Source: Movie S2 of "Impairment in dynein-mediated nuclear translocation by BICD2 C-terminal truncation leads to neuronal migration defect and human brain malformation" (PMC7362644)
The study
The authors found a BICD2 variant, K775X, which cuts off the C-terminal end of the protein, in a patient with a brain malformation. BicD2 is an adaptor for the motor dynein. They put normal or variant BicD2 into embryonic mouse brains by in utero electroporation and test what it does to newborn cortical neurons.

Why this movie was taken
To watch single living cells that express the variant; a companion movie shows a cell expressing wild-type BicD2. Mouse embryos were electroporated at E14.5 with BicD2 K775X plus GFP, and 350 µm coronal slices were cultured about 2.5 days later (the caption says E16.5, the text E17.5). Single panel, labelled K775X: a cell in the intermediate zone. Green is GFP, which marks electroporated cells. An inverted fluorescence or confocal microscope was used; which one is not stated. The printed clock (mm:ss) runs from 00:00 to 195:00, 40 frames, about 5 min apart. Scale bar 5 µm. Orientation is not stated for this file.

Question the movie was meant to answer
How do the position and shape of a cell expressing BicD2 K775X behave over about three hours?

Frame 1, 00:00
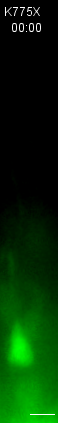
The GFP-marked cell is probably a newborn cortical neuron crossing the intermediate zone. Such neurons arise near the ventricle, pass through a multipolar stage, become bipolar and then climb radial glial fibres toward the cortical plate. In migrating neurons generally, a leading process extends first, the centrosome moves into its base, and dynein helps draw the nucleus along microtubules toward it, so the soma advances in jumps. BicD2 links dynein and dynactin to cargo: its N-terminal coiled coils engage the motor, while its C-terminal region binds cargo. At the nuclear envelope it binds RanBP2 in dividing progenitors but Nesprin-2 in postmitotic neurons, and K775X is reported to disrupt Nesprin-2 binding (PMC10022797). The mouse cell should still make its own BicD2, so any defect would suggest that the variant interferes with normal function, perhaps by occupying dynein that it cannot anchor to the nucleus.

At the start, the cell is polarized, with a teardrop-shaped soma, roughly 5 µm wide, tapering from a broad rear to a narrow tip. Faint strands beyond the tip, roughly in line with it, may be its leading process, though a neighbour's process is possible. Diffuse GFP behind the soma probably comes from out-of-focus electroporated cells, suggesting that the ventricle lies on that side. GFP fills the cytoplasm and reports neither BicD2 nor the nucleus, and one frame cannot show whether the soma is moving.

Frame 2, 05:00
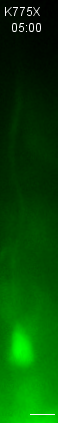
The soma stays where it was while a long, thin process becomes visible ahead of it, so the cell is probably already bipolar, with its leading process laid out before the nucleus moves. The thread curves gently in line with the soma's tapered tip and can be followed to roughly 50 µm ahead. That length could not plausibly have grown in five minutes. The faint strands nearer the soma were present earlier, and the first frame appears to use a darker cut-off that would hide signal this weak, so the process was most likely already there.

This strengthens the leading-process reading, but the link to the soma is too faint to trace without a break. The thread could instead be the GFP-filled fibre of a radial glial progenitor, which the neuron might be using as its track.

The soma keeps its broad rear and narrow tip, with no measurable advance. Because migrating neurons normally pause between nuclear jumps, one still interval does not yet indicate a K775X defect.

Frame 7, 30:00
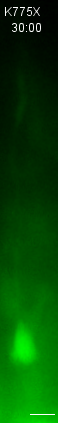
The soma remains parked through the first 30 minutes, with no net advance beyond about 1 µm, so nuclear movement is either between jumps or stalled. Its rear first settles back by about 1 µm, then comes forward about 1.4 µm between 20 and 25 minutes while the tip stays put, so the soma briefly lengthens and shortens without leaving its place. The rear could be contracting, but the tissue just ahead shifts forward slightly too, so part of this is probably tissue movement. Migrating cortical neurons can cover several micrometres in this time, but pauses this long also occur, and the K775X effect stays unproven. The soma keeps its broad rear and pointed front, so its polarity persists without net translocation.

The process ahead is less still: its distal part shifts roughly 1–1.5 µm farther from the starting position, and its clear stretch now begins about 3 µm farther out, while the middle fades. If this is the leading process, its distal part may be remodelling without drawing the soma forward. A small stretch of the slice or a change in the fibre's depth could produce the same shift, however, and GFP reports neither motor activity nor nuclear position.

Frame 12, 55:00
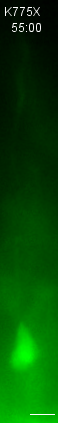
The neuron still makes no forward progress after 55 minutes, and its soma has settled back slightly. Mostly between about 35 and 45 minutes, the rear shifts roughly 1 µm away from the leading side and rounds out, then holds. The tip retreats much less, so the soma lengthens slightly and its brightest, thickest part sits farther back. This is the opposite of a nuclear jump, in which the cell body moves toward the leading process. The nucleus may have slipped rearward under weak forward pull, but GFP does not mark it, and a slight tilt or focus change could contribute.

The distal process persists as a wavy thread, with its bend about 1 µm farther from the soma. Because the two shift in opposite directions, simple drift of the whole slice cannot explain both. The soma stays polarized but is not advancing, which fits impaired dynein-driven nuclear movement under K775X; a long natural pause remains possible.

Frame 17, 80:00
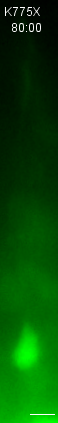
The neuron is still stalled at 80 minutes, with its soma polarized but making no net advance. Between about 65 and 75 minutes, tip and rear together shift up to about 1 µm toward the leading side while the soma becomes blunter and dimmer. By 80 minutes much of this has reversed and the taper returns. The process ahead and the blurred tissue beside it move forward with the soma by a similar amount, and most of them return with it. The slice itself therefore probably shifted and came back, and this was not a pull on the nucleus. A nuclear jump would carry the soma forward past its surroundings and leave it there.

The soma and distal process also shift sideways together by 0.5–1 µm, again most simply explained by slice drift. The 55-minute rearward shift was no larger than this wobble, so nuclear slippage now looks less likely.

The process persists, so loss of the leading process is not an obvious cause of the stall. That keeps weak dynein coupling to the nucleus plausible, though GFP cannot show it.

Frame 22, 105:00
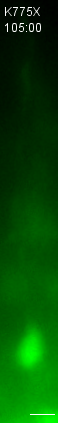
The neuron remains stalled at 105 minutes: its soma keeps a broad rear and a tapered front, with no net advance toward the leading side. Between about 85 and 95 minutes the rear settles back by up to 1 µm and its GFP looks denser, but both reverse largely by 105 minutes. This is another wobble or focus change, not a nuclear jump.

The soma does drift sideways by nearly 1 µm, across its migration axis; tissue just ahead of it moves 0.4–0.6 µm the same way, while the distal process barely follows. Local tissue deformation or slight rotation therefore fits better than simple translation or movement by the cell, and neither would carry the neuron toward the cortex.

From about 85–95 minutes the clear distal stretch of the process shortens toward a compact spot about 50 µm ahead, with a faint trace still running past it. Cytoplasm may be gathering into a local swelling, or less of the fibre may be in focus.

Behind the soma, a bright GFP-marked structure, probably another electroporated cell, becomes more conspicuous at the edge of view. It may be approaching or coming into focus, so it cannot yet show whether neighbours migrate normally. The persistent stall still fits weak dynein-driven nuclear movement under K775X, without proving it.

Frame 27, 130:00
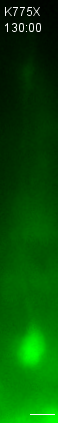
The neuron remains stalled at 130 minutes, now more than two hours without a nuclear jump. Its soma keeps a rounded rear and tapered front, and neither end advances measurably. The GFP-filled rear looks denser and broader around 115–120 minutes, then largely recovers, so this is another passing wobble or focus change.

A faint strand now emerges from the soma's tip, clearest at 120–130 minutes, and heads toward the distal process. This strengthens the case that the neuron has its own leading process, though a gap still prevents tracing the two as one. Far ahead, the clear distal stretch becomes still shorter and brighter, a compact patch about 50 µm from the tip, while a fainter thread continues beyond it. Cytoplasm may be gathering into a local swelling along the process there, or only a short stretch may remain in focus.

A polarized cell with a process but an immobile soma fits impaired dynein-driven nuclear movement better than lost polarity, although GFP cannot identify the cause. The neighbour behind stays at the edge, with no clear approach.

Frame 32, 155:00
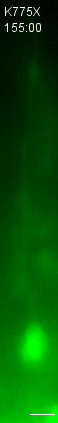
The neuron remains stalled at 155 minutes. Its rear and tip both move forward by roughly 0.5–1 µm, mostly by 140 minutes, so the soma shifts a little as a unit. The process ahead and its distal patch shift forward by about 0.4 µm over the same period, so tissue movement probably explains much of this; it is far short of a nuclear jump. GFP looks denser in the soma at 150–155 minutes, which could reflect slight compaction or a focus change.

From about 140 minutes the process becomes traceable again as a long, thin thread between the distal patch and the region just ahead of the soma. The earlier fading of its middle was therefore more likely a loss of focus than retraction. The patch itself remains compact and brightens, so a local swelling there is still possible.

From about 145 minutes, a blurred GFP-marked body emerges about 17 µm ahead of the soma, to one side, and edges perhaps 1–2 µm forward. It is probably another electroporated cell entering focus, possibly migrating. If so, the surrounding tissue still permits movement, but its blur makes this weak evidence that the stall is cell-specific.

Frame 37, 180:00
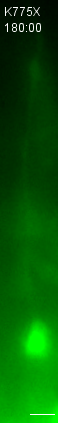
The neuron stays parked for most of this interval, then its soma makes a small forward shift in the final five minutes. GFP becomes denser through the soma by 170 minutes as the rear settles back by roughly 0.5–1 µm. Between 175 and 180 minutes, the rear moves forward about 1.5 µm and the tip about 1 µm, leaving a compact soma. The process ahead barely moves with it, so whole-slice drift is unlikely. This could be a weak nuclear pull or rear actomyosin contraction, but part of it undoes the earlier settling, and a tilt or focus change remains possible. It is far short of a typical jump and may not last.

The process remains long, and a faint thread continues beyond its bright patch, so that patch is probably a swelling along the process, not its end. Until about 175 minutes a faint oblique strand also meets the process nearly 40 µm ahead of the soma, at a slight bend. It may be a side branch of the leading process, or a neighbour's process crossing it at another depth. The blurred body ahead fades and slips back, so its earlier advance is no longer good evidence for a migrating neighbour.

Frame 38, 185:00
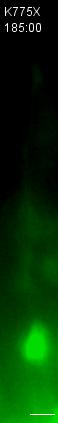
The neuron loses its late forward shift within five minutes, so that movement was not the start of a nuclear jump. Its rear settles back by about 1.4 µm, undoing most of the previous gain, while the tip moves much less. The soma therefore lengthens again into its familiar broad-backed, tapered shape. A completed nuclear translocation would have left the cell body farther forward.

The small patch on the distal process also shifts back by roughly 1 µm, but the stretch of process nearer the soma moves much less, so uniform slice drift does not explain everything. The larger movement at the rear might reflect elastic recoil after a failed pull or contraction, but a tilt, focus change or local tissue deformation fits too. This frame appears to have a darker cut-off that hides faint signal, including any thread beyond the patch, so neither the dimmer soma nor the apparent end of the process indicates a change within the cell.

After 185 minutes the neuron remains polarized with its process in place but its soma stalled, still consistent with poor dynein-driven nuclear movement under K775X.

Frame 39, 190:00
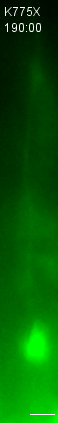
The neuron stays parked: its soma keeps the same broad rear and tapered front, and neither end moves measurably from where it settled at 185 minutes. The brief forward shift has not resumed, so there is still no sign of a nuclear jump.

The brighter field probably reflects a return to the earlier image cut-off, not new GFP made by the neuron. The process is again easy to follow between the soma's tapered side and the small patch about 50 µm ahead, with a faint trace beyond the patch. The patch itself holds its place, which supports a swelling along a stable process, though the join to the soma remains indistinct.

The process thus outlasts more than three hours without net soma advance. That fits poor coupling of dynein to the nucleus under K775X better than loss of the process, but GFP cannot show the nucleus or the motor.

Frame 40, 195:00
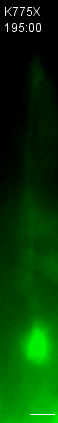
The neuron ends the recording still stalled. Its soma keeps a broad rear and a short tapered front, and it shifts sideways by only about 0.3 µm, with no forward step. This frame again seems to have a darker cut-off, so the slightly smaller outline of the soma is not evidence of contraction.

The distal patch, about 50 µm ahead, looks sharper and more pointed because the faint signal around and beyond it drops out of view. Its length, brightness above its surroundings and position are otherwise the same as five minutes earlier, so it gives no good evidence of a growth cone or of growth. A swelling along a longer process remains the better reading.

Over 195 minutes, the cell keeps its polarity and probably its leading process, yet its soma makes no lasting advance. If K775X BicD2 ties up dynein or misdirects it, weak pulling on the nucleus could produce this. A single cell with no nuclear or motor marker cannot prove that, so the wild-type companion and counts across many cells matter.

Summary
The cell is probably a newborn cortical neuron crossing the intermediate zone. In such neurons a leading process extends first, then dynein helps draw the nucleus along microtubules toward the centrosome, so the soma advances in jumps. BicD2 links dynein to the nuclear envelope, through Nesprin-2 in postmitotic neurons, and K775X is reported to disrupt that binding (PMC10022797).

At 00:00 the soma was a teardrop, tapered toward faint strands ahead. From 05:00 a thin process could be followed to roughly 50 µm away. The soma then stayed parked: small shifts at 20–25, 35–45, 65–80, 85–105 and 130–140 minutes did not add up to an advance, and those at 65–80 and 130–140 were largely shared by the surrounding tissue. From about 90 minutes the distal signal condensed into a compact patch that stayed about 50 µm ahead, with a faint thread beyond it. Between 175 and 180 minutes the rear moved forward about 1.5 µm, but most of this was lost by 185. At 195 minutes the neuron was still polarized and stalled. Weak dynein-driven nuclear pulling could explain this, but GFP shows neither dynein nor the nucleus.

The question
The soma made no lasting advance over 195 minutes: net forward change was below about 1 µm between 00:00 and 195:00. It moved about 3.5 µm sideways. The process and distal patch ended up shifted the same way by a similar amount, so tissue drift and deformation probably explain most of that. The soma kept a broad rear and tapered front but became broader and more oval, although brighter, saturated signal late on exaggerates its width. A long process probably persisted, although its join to the soma was never clear.

In the companion movie, a wild-type-expressing cell advances about 50 µm in the same 195 minutes, with a slow phase of about 40 minutes. The K775X cell therefore stays still far longer than that cell's pause. The movie answers clearly for soma position and partly for shape. One cell per condition still does not prove that K775X caused the stall. In mouse slices lacking BicD2 in neurons, somata also lagged while leading processes were longer (PMC6815425), which fits this picture.

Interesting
First, the forward shift at 175–180 minutes was barely shared by the process ahead. It and its recoil by 185 could be a failed nuclear pull or a rear contraction. Confidence is low, since focus or tilt could mimic it. Labelling the nucleus and centrosome, with faster three-dimensional imaging, would show whether they separate and whether the nucleus slips back. Blebbistatin would test for actomyosin.

Second, the distal patch holds its distance from the soma to within about 2 µm. Because a thread runs past it, it is more likely a swelling on a process or radial glial fibre than a growth cone. A faint oblique strand meeting the process at 150–175 minutes could be a side branch or a crossing neighbour. I am fairly sure the patch persists, but unsure of its identity. Sparse membrane labelling, a radial glial stain and EB3 comets could distinguish these.

Third, the early teardrop becomes blunter and more oval by 130–195 minutes. Tension toward the leading process may have fallen, or the focal plane and signal saturation may have changed its outline. Confidence is low. Volumetric shape measurements in many wild-type and K775X cells, plus laser cutting of the process, would test this.

